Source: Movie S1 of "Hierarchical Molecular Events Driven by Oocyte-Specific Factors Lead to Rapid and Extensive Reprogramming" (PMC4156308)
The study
The authors permeabilize mammalian cultured cells and inject about 300 of them into the giant nucleus (germinal vesicle) of a Xenopus first meiotic prophase oocyte, where they do not divide. They then study transcription and the proteins present in the transplanted nuclei.

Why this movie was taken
To follow the donor cells' own RNA polymerase II. Donors are human U2OS cells expressing YFP-RPB1, the tagged catalytic subunit of RNA polymerase II (green). The recipient oocyte expresses Cherry-tagged histone H2B from injected mRNA (red), so red reports protein supplied by the oocyte. No inhibitor is mentioned. For live imaging, germinal vesicles are isolated under mineral oil. Single merged two-colour panel of confocal projected Z sections, one frame every 20 min for about 12 h (35 frames in the file), starting 15 min after transplantation. The caption gives a 20 µm scale bar, but no bar or clock is visible in the two frames checked.

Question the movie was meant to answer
What happens over time to the donor RPB1 signal and the oocyte-supplied H2B signal in the transplanted nuclei?

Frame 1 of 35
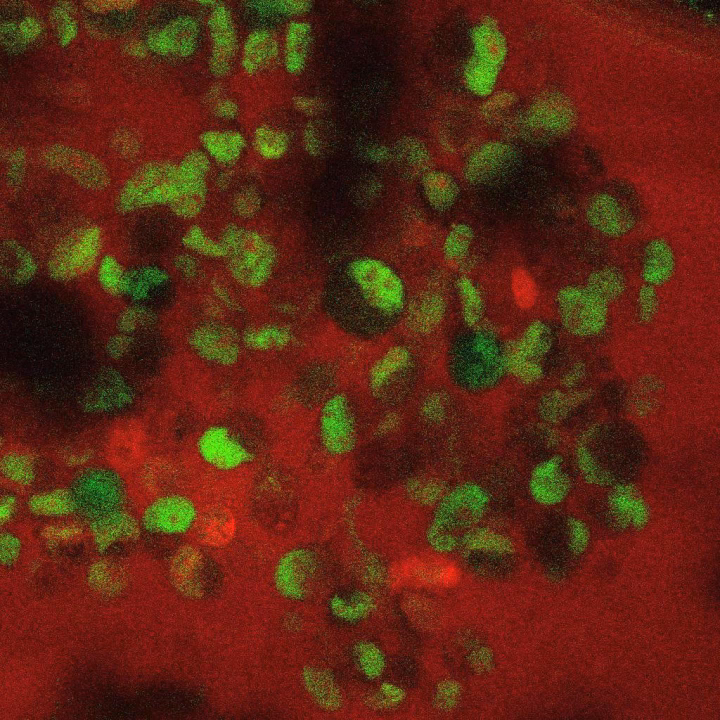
Human U2OS nuclei sit as a loose crowd inside a Xenopus germinal vesicle, and at 15 min most still carry their own transcription machinery. YFP-RPB1, the catalytic subunit of donor RNA polymerase II, fills most nuclei and is weak in rounded internal patches, probably nucleoli, where RNA polymerase I works instead.

The oocyte has supplied Cherry-H2B, which is spread through the surrounding nucleoplasm as a large pool not yet bound to donor chromatin. A prophase oocyte nucleus is stocked with histones, chaperones and transcription factors. In other work it reprograms transplanted nuclei without replication or cell division, so any change here should come from protein exchange on existing chromatin.

Exchange has barely begun in most nuclei, where RPB1 dominates over H2B. A few nuclei are already H2B-rich with little RPB1; they may have been more permeable, or may have expressed little YFP-RPB1 from the start. Several RPB1-positive nuclei lie to one side of a rounded compartment that excludes H2B, probably leftover donor cytoplasm behind incompletely opened membranes, which could delay entry.

The experiment asks whether donor polymerase stays on its chromatin or is lost as oocyte proteins move in. RPB1 signal reports the polymerase's presence, not its activity.

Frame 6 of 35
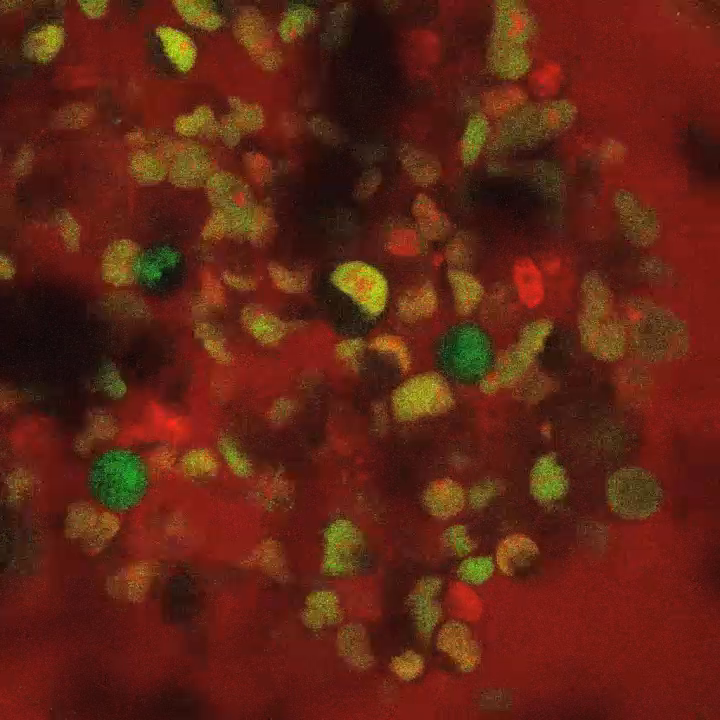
Most donor nuclei are now taking up oocyte histone while their own polymerase declines. By about 1 h 55 min, Cherry-H2B has built up gradually in nuclei that began RPB1-dominated, leaving many with both proteins and dimmer YFP-RPB1. Some H2B is probably being deposited on donor chromatin by oocyte chaperones, though the signal cannot separate bound from free histone. Small H2B-rich patches inside several nuclei may be nucleoli, which can hold free histones in other systems.

A few rounded bodies still exclude H2B and keep clear RPB1 signal, so they are probably poorly permeabilized cells. Their persistence argues against bleaching as the sole cause of RPB1 loss elsewhere and suggests that loss requires access to the oocyte nucleoplasm, by leakage, displacement or degradation.

The large central nucleus has gained H2B although its adjoining compartment still excludes it, so that compartment does not seal off the nucleus, contrary to my earlier suggestion. RPB1 remains relatively strong there, so histone entry can precede substantial polymerase loss.

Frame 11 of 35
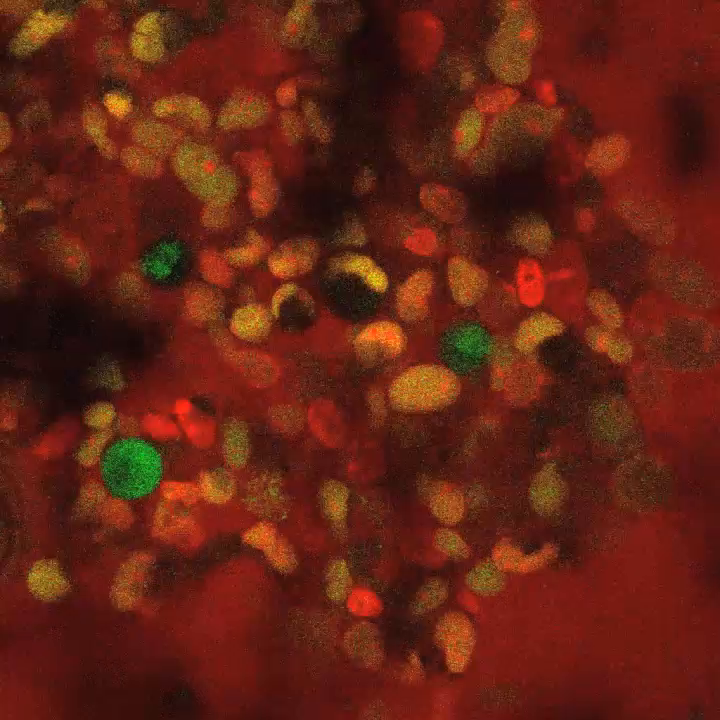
Donor nuclei keep trading their own polymerase for oocyte histone, but slowly and each at its own pace. By about 3 h 35 min, most nuclei have moved gradually from RPB1-dominated to mixed or H2B-dominated, with no sudden step. Many now hold more Cherry-H2B than the surrounding nucleoplasm; free diffusion alone would tend only to equalize the two, so the nuclei are probably retaining histone, most simply on chromatin. RPB1 is reduced yet still detectable in many, perhaps a slowly exchanging, chromatin-bound fraction.

The rounded bodies still exclude H2B and keep RPB1. One near the middle has dimmed somewhat without gaining histone, so bleaching or a focus shift may contribute there, but the largest stays bright, again linking major loss to oocyte access.

The central nucleus now appears as a narrower crescent around its H2B-free compartment, which may have swollen against it, though rotation could look similar. Its neighbour below has changed from blocky to a smooth oval while gaining H2B, suggesting chromatin is loosening or the nucleus swelling.

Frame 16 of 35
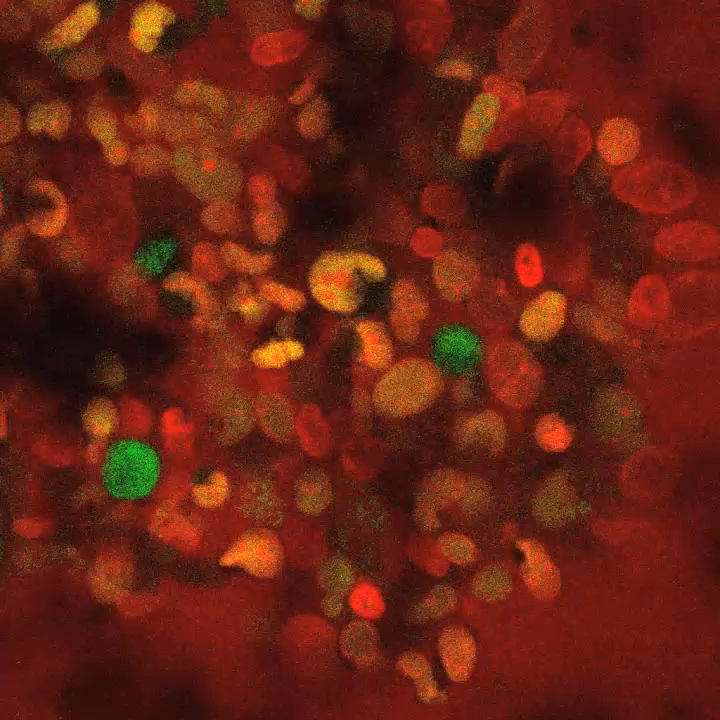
Polymerase keeps fading without a sudden switch: by about 5 h 15 min YFP-RPB1 is down by about a tenth across the field. The large oval below the centre loses nearly a third of its RPB1 signal while its interior H2B also dips slightly, so its shift toward H2B is polymerase declining, not histone still arriving.

Nuclear outlines change more conspicuously. The central nucleus goes from a crescent to a broad C as its H2B-free gap shrinks, mostly in the last 40 minutes. Its new limb first shows faintly at full extent and then brightens, so an existing part of a cup-shaped nucleus is probably turning or moving into the imaged section, rather than spreading into a collapsing compartment. A nucleus right of the middle rounded body similarly becomes a full oval as its gap disappears. Both still hold RPB1 alongside H2B.

The rounded bodies still exclude H2B. The middle one is brighter again for RPB1, so its earlier dimming was probably focus rather than bleaching. Large H2B-rich nuclei at the cluster's edge came into clearer view, so their size cannot be taken as growth.

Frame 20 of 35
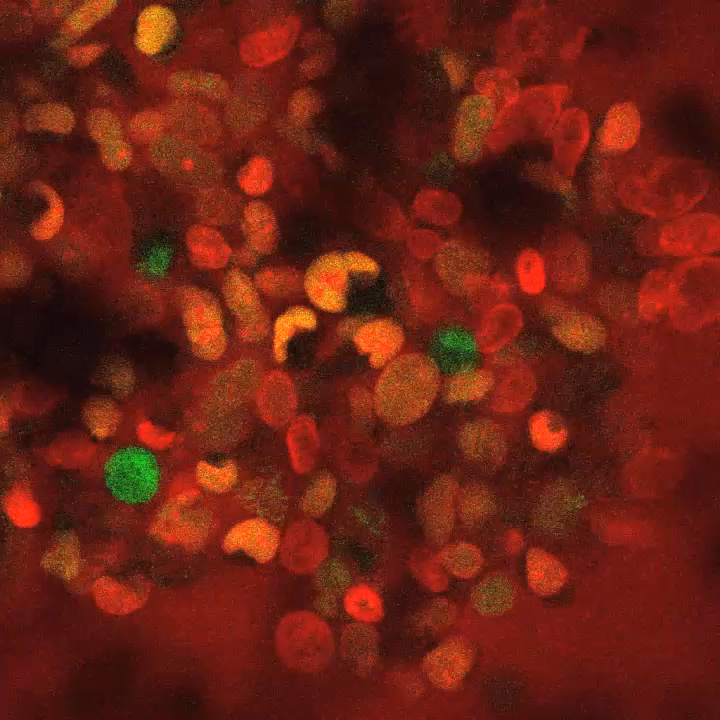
Oocyte histone keeps replacing donor polymerase nucleus by nucleus, over about an hour in the clearest case. An oval nucleus below and left of the central one, mixed at 5 h 15 min, loses over half its RPB1 and becomes H2B-dominated by 6 h 35 min, its H2B now strongest at the rim. That rim may be chromatin packed against the nuclear envelope, which several other H2B-rich nuclei also show.

The large oval below the centre visibly swells, becoming rounder and about a quarter larger in outline. Its RPB1 signal falls by about a quarter while H2B hardly rises, so dilution in a larger nucleus could explain much of this fading, although a section moving to a wider part may add to the growth. In similar transplants of mouse nuclei, chromatin begins dispersing by 4 h and its area about doubles by 24 h [PMC10924218].

H2B-free gaps also return: the central nucleus's gap widens, its lower-left neighbour becomes a crescent around one, and a teardrop-shaped nucleus becomes an oval and then notched. Such reversals fit turning or reversible deformation.

The largest rounded body stays RPB1-bright and without H2B, still arguing against bleaching as the main cause of loss.

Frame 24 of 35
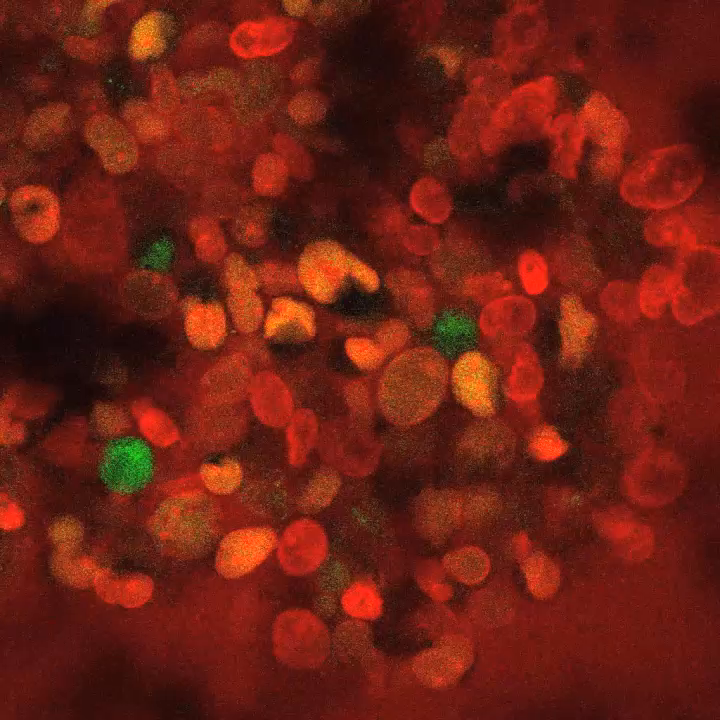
By about 7 h 55 min, many donor nuclei hold mainly oocyte H2B, and further exchange is slow. The large oval below the central nucleus keeps swelling in outline and shows a clearer H2B rim. Inside it both proteins become fainter, RPB1 by about a quarter and H2B by about a tenth, so part of the polymerase's fading is probably dilution rather than departure. The RPB1 that remains fills the interior, though the signal cannot show whether it is chromatin-bound or transcribing.

Nuclear outlines change faster than protein content. A notched nucleus near the lower edge fills into a smooth oval, mostly within 40 minutes, while the central nucleus keeps its H2B-free gap. Its lower-left neighbour turns from crescent to folded cup in the last 20 minutes, probably largely by turning in soft nucleoplasm. The RPB1 fringes beside nuclei at 7 h 35 min are not polymerase release: the H2B image there repeats the previous time point while the RPB1 image moves on.

All three rounded bodies still exclude H2B. The largest keeps its RPB1, but the middle and smallest have dimmed, by focus, bleaching or slow loss.

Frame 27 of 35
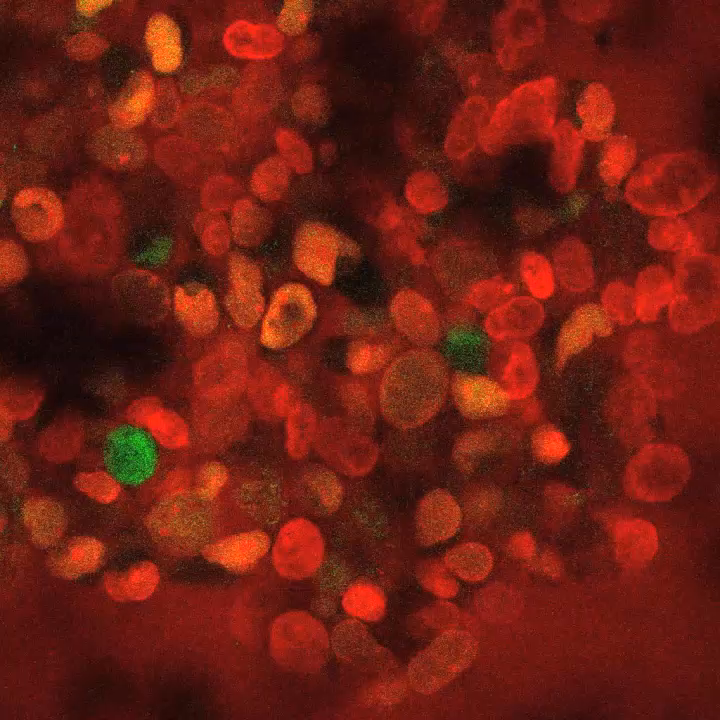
Donor polymerase keeps declining slowly over this hour, to about 8 h 55 min, while the donor nuclei keep turning or deforming. RPB1 falls by about an eighth across the field. The large oval has stopped enlarging, yet its interior RPB1 drops by about a fifth, so dilution by swelling no longer explains its fading. The largest rounded body dims by a similar fraction, however, so focus or bleaching could account for much of this step.

The nucleus beside the middle rounded body becomes somewhat more H2B-weighted, but it also swings from upright to sideways, so part of that shift may reflect a different optical section. The central nucleus's lower-left neighbour opens stepwise from a folded cup into a ring around a hollow poor in both proteins. A cup-shaped nucleus turning its mouth toward the viewer would explain this without chromatin being rebuilt, though reshaping remains possible.

The rounded bodies still exclude H2B. The middle one dims, and its RPB1 lies on one side beside a dark region, an arrangement already visible in its first hour. This could be a nucleus next to cytoplasm in an unopened cell, consistent with blocked access protecting donor polymerase.

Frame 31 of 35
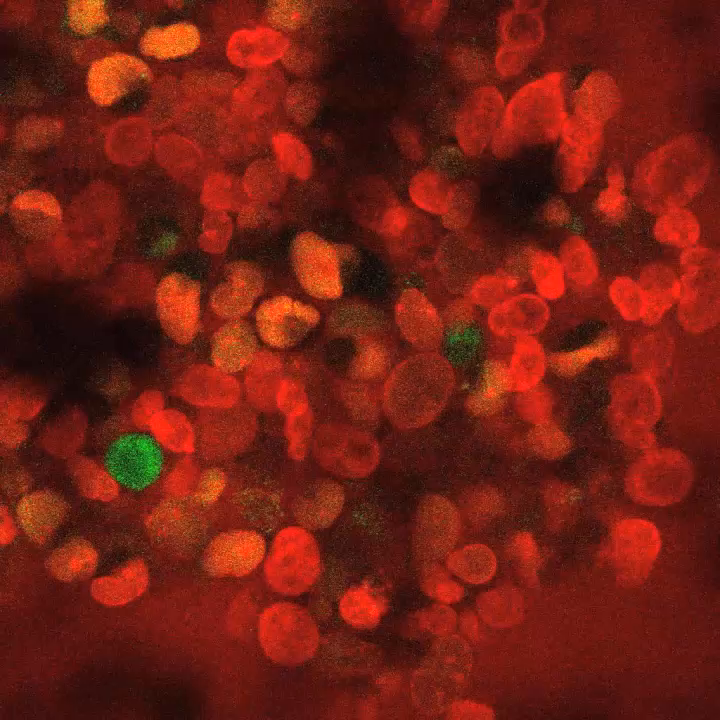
Donor polymerase is clearly being lost from an accessible nucleus: by about 10 h 15 min, the large oval below the central nucleus has lost more than half of the RPB1 it held 80 minutes earlier. Its outline is unchanged and the largest rounded body does not dim, so neither swelling nor bleaching explains this. The decline is steady from frame to frame, and because interior H2B hardly changes, the oval looks more H2B-rich mainly through polymerase loss. At 9 h 55 min the H2B image repeats that of 8 h 15 min, so the colour mix there says nothing about exchange.

The lower-left neighbour of the central nucleus opens from a ring into a C within 40 minutes, then closes into a lobed oval with a small dark hollow. A nucleus toward the right edge goes from crescent to plump to a thin strip. Such reversals fit cup-shaped or flattened nuclei tumbling better than steady chromatin remodelling, though bending remains possible.

The largest rounded body stays RPB1-bright without H2B. The middle and smallest dim a little further without filling with histone; the smallest gains a trace of H2B signal, which could be slow leakage or blur from brighter neighbours.

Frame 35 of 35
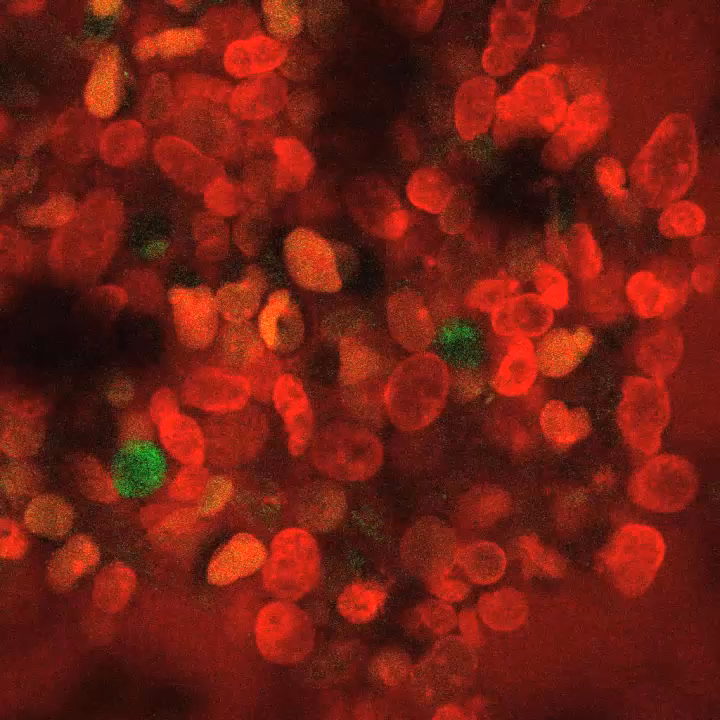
The donor nuclei keep losing polymerase, but replacement is incomplete at about 11 h 35 min. The large oval below the central nucleus fades gradually to almost no RPB1 inside its Cherry-H2B rim, without changing size. The central nucleus and several others remain mixed, though the central one keeps only about a fifth of its starting RPB1 signal. The retained polymerase may be more tightly bound or harder for oocyte factors to reach; the signal cannot say which, or whether oocyte polymerase takes its place.

Nuclei also look soft. The thin nucleus near the right edge lengthens a tail, then becomes a compact oval within 40 minutes, and another H2B-rich nucleus briefly shows a tail curving along a dark region. Bending or stretching probably adds to the tumbling I favoured. The central nucleus's lower-left neighbour reopens around its hollow.

The middle rounded body regains part of its RPB1 signal, so some of its dimming was focus. The largest dims slightly but still excludes H2B. All three rounded bodies are now dimmer than at their brightest, so bleaching or slow loss contributes, yet polymerase loss remains greatest where histone enters.

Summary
The transplanted human nuclei gradually lose their own polymerase and take up oocyte histone, without any visible division. At 15 min, most are rich in donor YFP-RPB1, while Cherry-H2B forms a pool in the surrounding nucleoplasm. By 1 h 55 min, histone has entered many nuclei and RPB1 has dimmed by about a fifth across the field. By 3 h 35 min, most are mixed or H2B-dominated, and many hold more H2B than their surroundings, suggesting retention, probably on chromatin. Exchange then continues at different rates: one oval nucleus goes from mixed to H2B-dominated between 5 h 15 min and 6 h 35 min. The large oval below the central nucleus first swells, by about half in outline area between 5 h 15 min and 7 h 55 min, while its RPB1 thins; it then stops enlarging and loses nearly all the rest by 11 h 35 min. Several nuclei are still mixed at the end. Rounded bodies that exclude H2B keep more of their RPB1, so loss probably requires access to oocyte nucleoplasm. Many nuclei also change outline, through tumbling, deformation or both.

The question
Donor RPB1 declines throughout as oocyte H2B accumulates; mean RPB1 signal over the field falls by roughly 70%, fastest in the first few hours, and some remains at 11 h 35 min. The movie answers the general trend clearly, but rates only partly: focus and nuclear positions change, few nuclei can be followed throughout, swelling dilutes both proteins, and the brightest H2B saturates. The H2B image is also repeated at 7 h 35 min (from 7 h 15 min) and 9 h 55 min (from 8 h 15 min), so the RPB1 fringes there are not polymerase release. The largest rounded body dims by only about a quarter from its brightest, which argues against bleaching as the main cause of loss but allows some. The movie cannot separate leakage, displacement and degradation of RPB1, or show chromatin binding, transcription or replacement by oocyte polymerase.

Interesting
1. Rounded bodies exclude H2B yet keep RPB1 for hours, although the middle and smallest dim by about a third to a half. They may be unpermeabilized cells, which remain as a few per cent of such preparations [PMC2877800], and would then be internal controls for access. I am fairly sure of the pattern, less of the cause. A membrane dye and an inert fluorescent dextran in the oocyte would test it.

2. Neighbouring nuclei lose RPB1 at different rates, and H2B entry can precede major loss, as in the central nucleus. Some polymerase may be held on chromatin, or permeability or starting cell state may differ. I am confident of the variation, unsure why. Photobleaching recovery of RPB1, transcription or proteasome inhibitors, and a dextran readout of permeability would help.

3. The large oval swells as H2B-rich rims become common, and several nuclei bend or show hollows. In similar transplants of mouse nuclei, chromatin disperses to about twice its area by 24 h and lamin A/C disappears [PMC10924218], so swelling and softening are plausible here. I am fairly sure of the rims and of this oval's growth, unsure about softening, since tumbling could explain many outlines. Tagged lamin with faster full three-dimensional imaging would separate these.

